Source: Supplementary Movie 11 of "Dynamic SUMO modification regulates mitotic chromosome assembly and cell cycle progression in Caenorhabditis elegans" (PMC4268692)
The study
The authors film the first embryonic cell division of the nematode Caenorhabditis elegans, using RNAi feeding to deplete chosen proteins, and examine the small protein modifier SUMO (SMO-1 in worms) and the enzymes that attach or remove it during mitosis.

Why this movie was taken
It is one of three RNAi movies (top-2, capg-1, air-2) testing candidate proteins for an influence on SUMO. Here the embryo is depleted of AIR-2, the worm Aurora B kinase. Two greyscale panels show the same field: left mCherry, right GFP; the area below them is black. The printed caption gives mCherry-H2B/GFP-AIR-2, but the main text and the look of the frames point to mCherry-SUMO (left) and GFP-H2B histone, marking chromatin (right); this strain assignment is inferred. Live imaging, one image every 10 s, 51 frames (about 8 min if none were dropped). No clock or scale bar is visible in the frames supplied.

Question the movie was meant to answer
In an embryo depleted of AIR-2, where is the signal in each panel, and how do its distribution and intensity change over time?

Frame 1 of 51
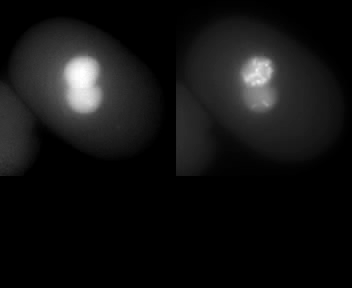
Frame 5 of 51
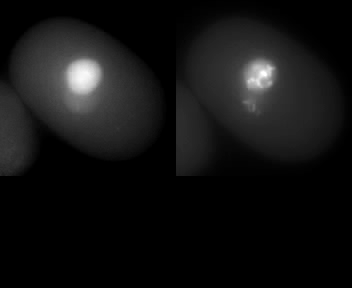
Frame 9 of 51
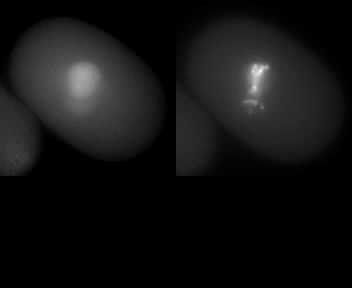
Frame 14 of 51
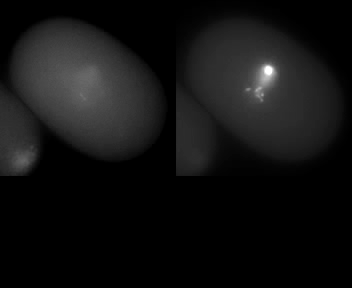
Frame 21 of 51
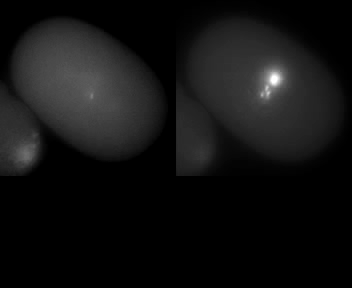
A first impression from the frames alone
Apposed pronuclei lose their contents about 50 s apart, the chromatin-poor one first. Seen: SUMO and diffuse H2B drain from the sparse pronucleus by about frame 5, while its partner stays bright to about frame 6 and then drains over frames 8-12. The sparse pronucleus is already the dimmer one in frame 1, so its leak may have begun before filming. The partner keeps a smooth round SUMO edge where it touches the emptied pronucleus, so each envelope acts as an independent barrier. Known: paired pronuclei normally open close together, and AIR-2 depletion can leave extra maternal DNA. Inference: chromatin load, an altered nucleus after failed meiosis, or AIR-2 itself may set when each envelope opens. Parental origin is unknown.

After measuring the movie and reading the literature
One pronucleus opens a minute before its partner
In one worm egg depleted of Aurora B, the chromatin-poor (probably sperm-derived) nucleus lost its contents about 55 to 65 seconds before the chromatin-rich nucleus touching it, whereas one normal egg filmed for the same paper shows a gap of only about 5 to 9 seconds.

What cannot be tested comes first. There is one air-2(RNAi) embryo, with no marker for parent of origin, lamin or centrosomes, so the cause of what follows is open.

In that embryo, two touching pronuclei lose their contents one after the other. The lower one, with a few rod-shaped chromosomes, is already losing SUMO in frame 1 and is nearly empty by frame 5. The upper one, packed with chromatin, stays full to frame 6 and empties over frames 7-12. Compared at equal brightness the lag is 65-70 s; scaled to each nucleus's own first frames it is 55 s. Soluble H2B leaves the lower nucleus at the same time. Bleaching and exposure are excluded by the constant neighbour, and simple defocus is unlikely because the lower chromosomes end sharper. The upper nucleus keeps a round SUMO edge beside its emptied partner, so each envelope acts as its own barrier.

The other movies set this in proportion. A lag this long appears in 0 of 4 testable movies. A short lag appears robustly in 2 of 4: wild type, 5-9 s, and ubc-9(RNAi), 4-12 s depending on method. These are about one frame interval. top-2(RNAi) shows none, and capg-1(RNAi) gives 19-26 s by one method and none by another. In the wild-type embryo the sperm-derived pronucleus, followed from the posterior cortex through rotation, is the one that dims first.

I infer that the sparse nucleus is paternal, since it lies toward the end that becomes the smaller cell, and that the dense one is maternal with chromatin that meiosis failed to discard. It has several-fold more H2B and no polar body is visible; others report missing polar bodies and excess DNA after loss of AIR-2 kinase activity. Why it opens late is untested: chromatin load, a badly built nucleus, poor centrosome contact, missing AIR-2 and chance all remain. The cyb-3(RNAi) case, where the paternal nucleus lags in condensation, speaks against chromatin load as a general rule.

The source paper shows only metaphase for air-2(RNAi) (Fig. 6, Supplementary Fig. 7), and the text passages read do not mention staggered opening. The nearest published result is the spd-3 mutant, where lamin leaves the paternal pronucleus several seconds earlier. What is left as new is the size of the lag, in one embryo. A meiosis-only failure with AIR-2 intact, against AIR-2 inactivation after meiosis, would decide.

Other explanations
1. Loss of AIR-2 itself slows opening of the maternal nucleus (about 0.2). For: the only long lag seen is in the AIR-2-depleted embryo (1 of 1, against 0 of 4 others); an Aurora B homologue is needed for timely breakdown in Cryptococcus (PMC6392335, abstract only). Against: both nuclei share the depleted cytoplasm yet only one is late.
2. Centrosomes engage the paternal nucleus better and trigger it first (about 0.2; could act with the best explanation). For: maternal nuclei far from centrosomes are known to lag. Against: the nuclei touch here. Centrosomes are unlabelled, so untested.
3. Embryo-to-embryo variation or damage to one nucleus (about 0.15). For: one embryo. Against: both nuclei condense chromosomes and the cell goes on to start cleavage.
4. Optical artefact (below 0.03): both channels agree and the neighbour is constant.
5. Reversed parental identity (about 0.2 to 0.25 as a challenge to the paternal label): rotation before filming cannot be excluded. It would need the sperm nucleus to hold the excess chromatin.

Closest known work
Nearest: PMC10488725 (passages opened), spd-3 mutant: lamin leaves the paternal pronucleus several seconds before the maternal one, tied to more PLK-1 in the paternal nucleus; no lamin asymmetry in controls. Same: paternal first in joined pronuclei. Differs: lamin rather than leakage, other gene, no chromatin difference, shorter lag.
PMC2991249 (passages opened): maternal condensation lags when pronuclei fail to migrate, ascribed to distance from centrosome signals (citing Hachet 2007 and Portier 2007, not opened). In cyb-3(RNAi) paternal condensation is late but catches up by breakdown.
PMC8172070 (passages opened): loss of AIR-2 kinase activity gives no polar bodies and excess DNA; no breakdown timing in passages read.
PMC10355831, PMC7544505 (passages opened): PLK-1 in pore and lamina disassembly; no parental lag in passages read.
PMC6392335 and PMC7948514: abstracts only; Aurora B and replication forks as influences on breakdown.
Left as new: only the size of the lag, about a minute between touching pronuclei with very unequal chromatin, in one embryo.

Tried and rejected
Wild-type half-times from the mCherry plateau alone: the channel is saturated before breakdown, so matched unsaturated levels were used, with GFP as a check. Late GFP levels were dropped because chromosomes enter the disc. My earlier statement that capg-1(RNAi) shows a 22-36 s lag is withdrawn: self-normalising gives -3 s. My earlier statement of 3 of 4 movies is narrowed to 2 of 4. The claim of a 'more than tenfold' stretch is dropped: 55-65 s over 5-9 s is about six- to thirteen-fold, from one embryo each. Integrated H2B was not read as ploidy. Movie 6 (s7) starts after breakdown.

